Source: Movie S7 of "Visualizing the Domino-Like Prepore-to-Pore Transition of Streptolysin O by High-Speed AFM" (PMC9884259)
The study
The author images streptolysin O, a pore-forming toxin of Streptococcus pyogenes, on a supported DOPC/cholesterol bilayer on mica. Its subunits assemble into rings and arcs. Earlier electron microscopy gave two heights: a taller prepore (about 11 nm) and a lower, membrane-inserted pore (about 6 nm).

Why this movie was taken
It belongs to the force experiments. Oligomers were formed from wild-type and mutant subunits mixed 8:2; the mutant carries an engineered disulfide bond meant to block insertion. Unattached protein was washed away, then the cantilever tip pressed briefly on a preselected spot of about 100 nm² (estimated mean force 25–100 pN). The spot and moment of pressing are not given in the caption. No fluorescent label: the colour scale shows topography, brighter being higher. Single panel, 120 × 120 nm, 200 ms per frame, clock 0–2.2 s. Scale bar 30 nm.

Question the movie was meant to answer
Does pressing on one spot change the height of a mixed oligomer, and if so, where and over what time?

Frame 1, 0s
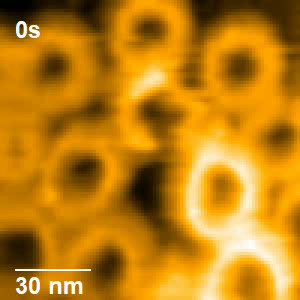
Streptolysin O subunits sit packed on a cholesterol-containing bilayer, most of them already joined side by side into closed rings, with some less complete assemblies among them. In this toxin family, monomers bind membrane cholesterol through their tip domain, stand upright and assemble into a prepore. Helical bundles in each subunit then unfurl into β-hairpins that join into a membrane-spanning barrel, and the subunit collapses toward the bilayer, which explains the drop from about 11 to 6 nm. Here, roughly one subunit in five carries a disulfide meant to block this step, so a mixed oligomer may stall upright. The tip will push on one spot to test whether force can overcome that stall, and whether the collapse stays local or spreads through neighbouring subunits.

At 0 s both height states appear to coexist. Two touching rings stand well above the others around most of their visible circumference, as expected of prepores, while most neighbours are lower and probably inserted. The central, irregular oligomer has one short tall segment beside lower stretches, perhaps a mixed state within one assembly, although an overlapping neighbour could also raise it. The brightness gives only relative height, and wild-type and locked subunits cannot be told apart. The complete tall ring is a plausible target, but nothing yet shows that it has been pressed.

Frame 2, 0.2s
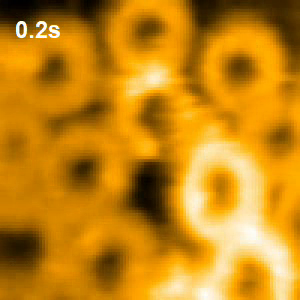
No oligomer collapses over these 200 ms. Both tall rings keep their height around the whole visible circumference, so ordinary scanning does not push them down at once. That fits prepores stalled by their disulfide-locked subunits, although one interval cannot separate a firm block from slow insertion. Their walls look thicker, and the assembly beside the lower tall ring appears higher. Insertion would lower subunits, so I read this as variable tip tracking or slight protein movement rather than a conformational step.

The central irregular oligomer keeps its short tall segment in the same place, which makes a passing fragment less likely but still does not rule out an overlapping neighbour. Its lower stretches shift slightly in outline, perhaps because an incomplete assembly is more flexible than a closed ring. The low rings barely move, as expected in such a crowded layer. These two frames therefore serve as a baseline, with no sign yet of a response to pressing.

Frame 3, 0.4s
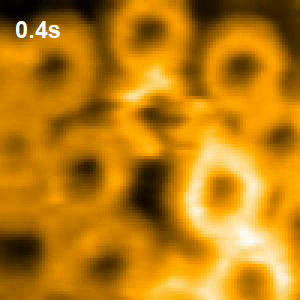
Both tall rings are still stalled upright after another 200 ms, so neither shows a collapse that could be assigned to pressing. The upper one becomes more angular and tapers toward the central oligomer, but its wall stays tall all the way round. Its subunits therefore seem to flex or shift while remaining in the prepore-like state. The assembly beside the lower tall ring loses the extra height it showed at 0.2 s, which supports reading that rise as fluctuation.

The central irregular oligomer changes most. Its tall segment persists but now forms a narrower, oblique ridge, while the lower stretches rearrange around a wider opening. An abrupt step along its edge, parallel to the scan lines, suggests that part of it moved while being scanned. I suspect a loosely closed or incomplete assembly, free to shift where closed rings are braced by their neighbours. Tip drag could do the same, so this is mobility rather than evidence of insertion.

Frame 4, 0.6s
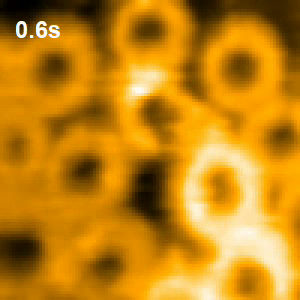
The central oligomer settles into a more coherent outline while keeping its tall and low parts. Its low stretches now form a smoother wall around a rounder opening, and the abrupt step along its edge is gone. The rearrangement at 0.4 s was therefore probably transient, from a flexible assembly shifting or being dragged by the tip. The tall segment fills out from a thin oblique ridge into a thicker block about 18 nm long, room for perhaps seven subunits at most, since subunits in a related prepore sit about 2.5 nm apart (37 around a 30 nm ring, PMC4381977) and the tip broadens everything it touches. Nothing here shows subunits inserting: the end away from the upper tall ring, which was barely above the low wall at 0.4 s, now carries the peak.

Its persistence through four frames favours a few upright subunits stalled beside inserted ones, although a fragment wedged against the adjoining ring would look similar. The upper tall ring becomes rounder again, so its angular shape was a fluctuation too. Both tall rings remain upright, with no response to pressing yet.

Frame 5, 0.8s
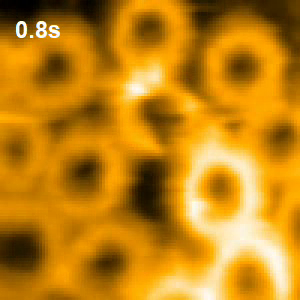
No subunits visibly insert over this interval, and both tall rings remain upright around their visible walls after four intervals of scanning. Ordinary imaging force has not released them so far, as expected if locked subunits hold back their wild-type partners. The wait alone does not prove a firm block, though: in another sequence of this study, a mutant oligomer in reducing agent stayed tall for more than 3 s and then lost much of its wall within one or two frames. Insertion can thus come as a late, sudden event rather than a slow sinking, and 0.8 s without loss of height says little about how long these rings would last.

The central oligomer keeps its tall segment in place, now resolved into two unequal lobes, perhaps small groups of upright subunits, although the tip is too broad to count them. Its lower wall flexes again: the opening turns from rounded to triangular, and a slight rise appears on the arm leading toward the upper tall ring. That rise is far below the tall segment and probably reflects movement or tip tracking. I said at 0.6 s that this assembly had settled; it is evidently still flexible, while its height pattern stays fixed.

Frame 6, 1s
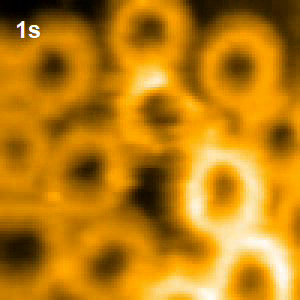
The tall segment of the central oligomer loses height at one end, but this is not yet a convincing insertion. Of its two lobes, the higher one drops to a low shoulder, while the peak now sits beside it, nearer the adjoining low ring. One or two upright subunits could have collapsed there, under the tip or spontaneously. However, the peak's position has shifted from frame to frame before, so the same subunits tilting or being dragged would look alike. If subunits have inserted, the lowered end should stay low, since membrane-inserted hairpins are not expected to pull back out. The two lobes I described at 0.8 s may therefore have been a momentary shape rather than distinct groups of subunits.

The lower wall flexes back, changing the opening from a triangle to a more rounded shape. Both tall rings remain upright around their visible walls, so neither shows a spreading collapse after a full second of scanning.

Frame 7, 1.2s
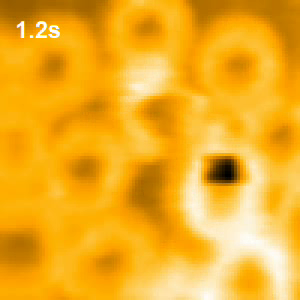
The tip now appears to press the upper tall ring, on the inner edge of its wall nearest the central oligomer and the adjoining half of its lumen. A sharply bounded patch, roughly 12 × 11 nm, suddenly reads as the deepest point in the field, close to the intended 100 nm². This depth probably records the tip's forced descent, perhaps indenting soft protein and bilayer, rather than subunit collapse, since inserted subunits should match the low rings around them. At 100 lines per 200 ms frame the patch occupies about nine lines, so the push lasted about 20 ms.

The walls on either side of the patch, scanned on the very same lines, remain tall, so force on one edge has not brought down the whole oligomer while it is being applied. The far wall is tall too, but it may have been scanned before the press. The wall beside the patch, toward the central oligomer, is less prominent than the sides, perhaps the first lowering or just the edge of the pressed area. The field's overall brightening fits a rescaled height range, not rising protein.

The central oligomer's tall segment peaks again at the end that dropped at 1 s, so that drop was probably tilting or tip drag, not insertion.

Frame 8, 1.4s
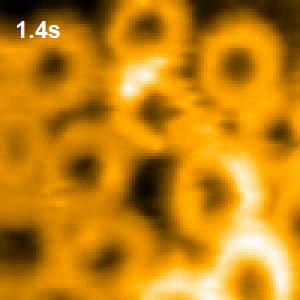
The pressed ring has now collapsed along roughly two-thirds of its wall, dropping to about the height of the neighbouring inserted rings. The deep patch is gone, supporting the reading that it recorded the tip's descent. The lowered wall remains continuous, which argues against subunits being torn away and fits force-triggered insertion, although height alone cannot show membrane-spanning hairpins.

The drop extends well beyond the pressed spot, along the wall facing the central gap and round to the far wall. The collapse therefore probably passed between neighbours, each falling subunit pulling on the next, within about one frame interval. It did not spread evenly: one arc, roughly 25 nm long, stays fully upright although it begins right beside the pressed spot and runs to the contact with the touching ring. Distance from the tip thus did not decide which subunits fell first. Locked subunits may hold this arc, or its neighbours may brace it. A lock is not required, since an unpressed oligomer of the unmixed toxin in the same study paused with a similar tall arc for several frames.

The touching tall ring stays upright, so the collapse has not crossed between oligomers. The central oligomer also keeps its tall segment, while low material closes the channel that had joined its opening to the gap.

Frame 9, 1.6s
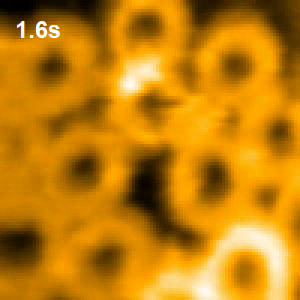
The pressed ring completes its collapse: the arc still upright at 1.4 s has dropped, leaving a continuous low wall as high as the neighbouring inserted rings, with only a faint rise on its outer side. The whole oligomer has therefore come down within about two frames of the press, in at least two stages, and the last arc fell with no second deep patch visible. This fits subunits pulling down their neighbours until the tension overcame the remaining resistance, though ordinary scanning force may have helped. Any hold by locked subunits on that arc amounted to a brief pause, and they could still have been lowered without inserting.

As the arc falls, the pressed ring and its touching neighbour both shift about 3 nm toward the central oligomer, while the other rings stay put. The central opening shrinks and remains closed off from the gap. Probably the collapse changes the ring's footprint or frees the contact between the two rings, so that they resettle in the crowded layer.

The lumen now reads as deep as those of nearby low rings, probably because the tip reaches in past a lower wall; this does not prove that lipid has left the pore. The touching ring remains tall, so the collapse still stops at the oligomer boundary. The central oligomer's tall segment also persists.

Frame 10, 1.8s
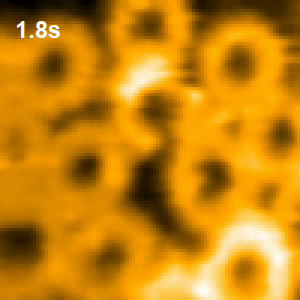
The pressed oligomer stays down: its wall remains continuous and level with the inserted rings, with no arc rising again. That persistence weakens the idea that the wall was only squeezed elastically, but it does not by itself show insertion. In the related perfringolysin O, fully disulfide-locked prepores pushed down by a tip also stayed low after the force was removed (PMC4714976). Wild-type subunits here may have inserted while locked ones were merely compacted. The lumen becomes crescent-shaped as the side facing the central gap bulges inward, deepening a notch already faint at 1.6 s. Subunits lowered without inserting might lean in there, or lipid might still be leaving, but tip tracking could contribute.

The central oligomer's opening is joined to the gap again. The low bridge that closed it at 1.4 and 1.6 s has gone, restoring the open arrangement it had before the press. This supports an incomplete, flexible assembly that was squeezed for a moment as the neighbouring ring settled. The small peak on its arm beside the neighbouring low ring, cut off abruptly along a scan line, rises near where slight rises came and went at 0.4 and 0.8 s, so it is probably a mobile part or fragment.

The tall segment and the touching tall ring persist, so the collapse remains confined to the pressed oligomer.

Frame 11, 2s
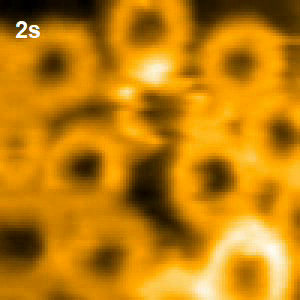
The pressed oligomer stays collapsed, and its lumen becomes somewhat rounder as the inward bulge recedes. A shallow notch remains on the side facing the central gap, where the wall has now leaned in for three successive frames, so it is more than a one-frame tracking error. A few subunits there may be settling into the lowered ring, though the cause cannot be read from height. The wall has been low for about 0.4 s with no elastic recovery, apart from a small rise on its outer side, well below prepore height, at the end of the arc that fell last. Subunits returning upright should form a tall wall segment, so a loose fragment or imperfectly lowered subunits seem more likely. Lasting low height fits insertion but would also fit locked subunits compacted without inserting.

The central oligomer's tall segment divides into a larger peak beside the adjoining low ring and a small one at its other end, with a lower stretch between. A few subunits may have inserted there, but this segment lost height at 1 s and regained it, so I favour tilting or tip drag. Its arc stays open toward the gap, and the small peak on its arm has faded, as a mobile fragment might.

The touching ring remains upright, still untouched by its neighbour's collapse.

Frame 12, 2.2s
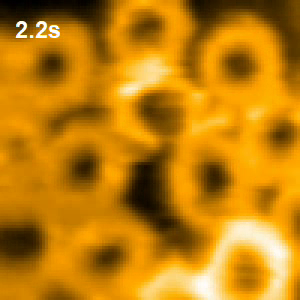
The pressed oligomer ends the movie still collapsed, its wall continuous and level with the inserted rings in four successive frames. The inward bulge and the small outer rise have gone. Elastic squeezing is now unlikely, but height cannot separate inserted subunits from locked ones compacted with their hairpins still folded. In perfringolysin O, lowering fully locked complexes took about 4000 pN spread over the ring (PMC4714976); the 25–100 pN estimated here is far less, so the wild-type subunits' own drive to insert probably did most of the work once the tip released them.

The central oligomer's tall segment rejoins into one oblique ridge: the larger peak fades while the small end peak lengthens and the low stretch between them fills. Inserted subunits should not rise again, so tilting or tip drag explains the split at 2 s better than insertion. Its opening is still joined to the gap through a channel about 8 nm wide, so this assembly ends the movie incomplete on that side, as it began.

The touching ring stays tall to the end, though scanned just as often. Local force therefore seems to release the stall, and the collapse runs around one oligomer, in at least two stages within about 0.4 s, without crossing to its neighbour.

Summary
Streptolysin O subunits link side by side on cholesterol-containing membrane into upright prepores. In this toxin family, they then unfurl hairpins, build a barrel and drop toward the bilayer. Here the disulfide-locked subunits probably stall mixed oligomers upright. Two touching tall rings stood among lower, probably inserted ones and kept their height under ordinary scanning from 0 to 1.0 s. At 1.2 s the tip apparently pressed the upper ring's inner edge, recorded as a sharply bounded deep patch of about 12 × 11 nm. By 1.4 s about two-thirds of its wall had dropped, leaving one arc of about 25 nm upright right beside the pressed spot; by 1.6 s that arc had fallen too, and the pressed and touching rings had shifted about 3 nm together. The wall stayed continuous and low through 2.2 s, with neighbouring subunits probably pulling one another down. The touching ring stayed tall. The central irregular oligomer flexed throughout, its opening briefly closed off at 1.4 and 1.6 s, but it kept a short tall segment whose shape fluctuated without lasting height loss.

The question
Pressing one spot appears to lower the whole mixed oligomer, far beyond the contact. The frame at 1.2 s shows the press, 1.4 s the partial collapse, and 1.6 s the complete one, within about 0.4 s of the press frame. Frames to 2.2 s show no recovery, and the touching tall ring serves as an unpressed comparison. The movie therefore answers where and when clearly at ring scale. It answers cause and mechanism only partly: this is one event, the press is inferred, and related oligomers can collapse suddenly without a press. The 200 ms frames cannot resolve subunit order. Height, even lasting height, cannot prove insertion, because fully locked perfringolysin O complexes pushed down by a tip also stay low (PMC4714976).

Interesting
First, an arc beside the pressed spot stayed upright at 1.4 s while more distant wall had fallen. Clustered locked subunits may have delayed the spread, but an unpressed oligomer of the unmixed toxin in the same study paused with a similar arc, so a lock is not required. I am confident of the pause, unsure of the cause. Faster scanning across mutant fractions, plus reducing agent to release the locks, would test it.

Second, the collapse stopped where the rings touched, although both rings shifted as the last arc fell. Force may pass through subunit interfaces that separate rings lack. I am moderately sure, from one pair; pressing many touching pairs, and single arcs, would test this.

Third, the lumen read much deeper once the wall fell. Lipid may have left, or the tip may simply reach farther past a lower wall, which I think more likely. Sharper tips with force curves inside the lumen, or pressing prepores over a dye-filled chamber, could distinguish these and show whether collapsed mixed rings conduct.

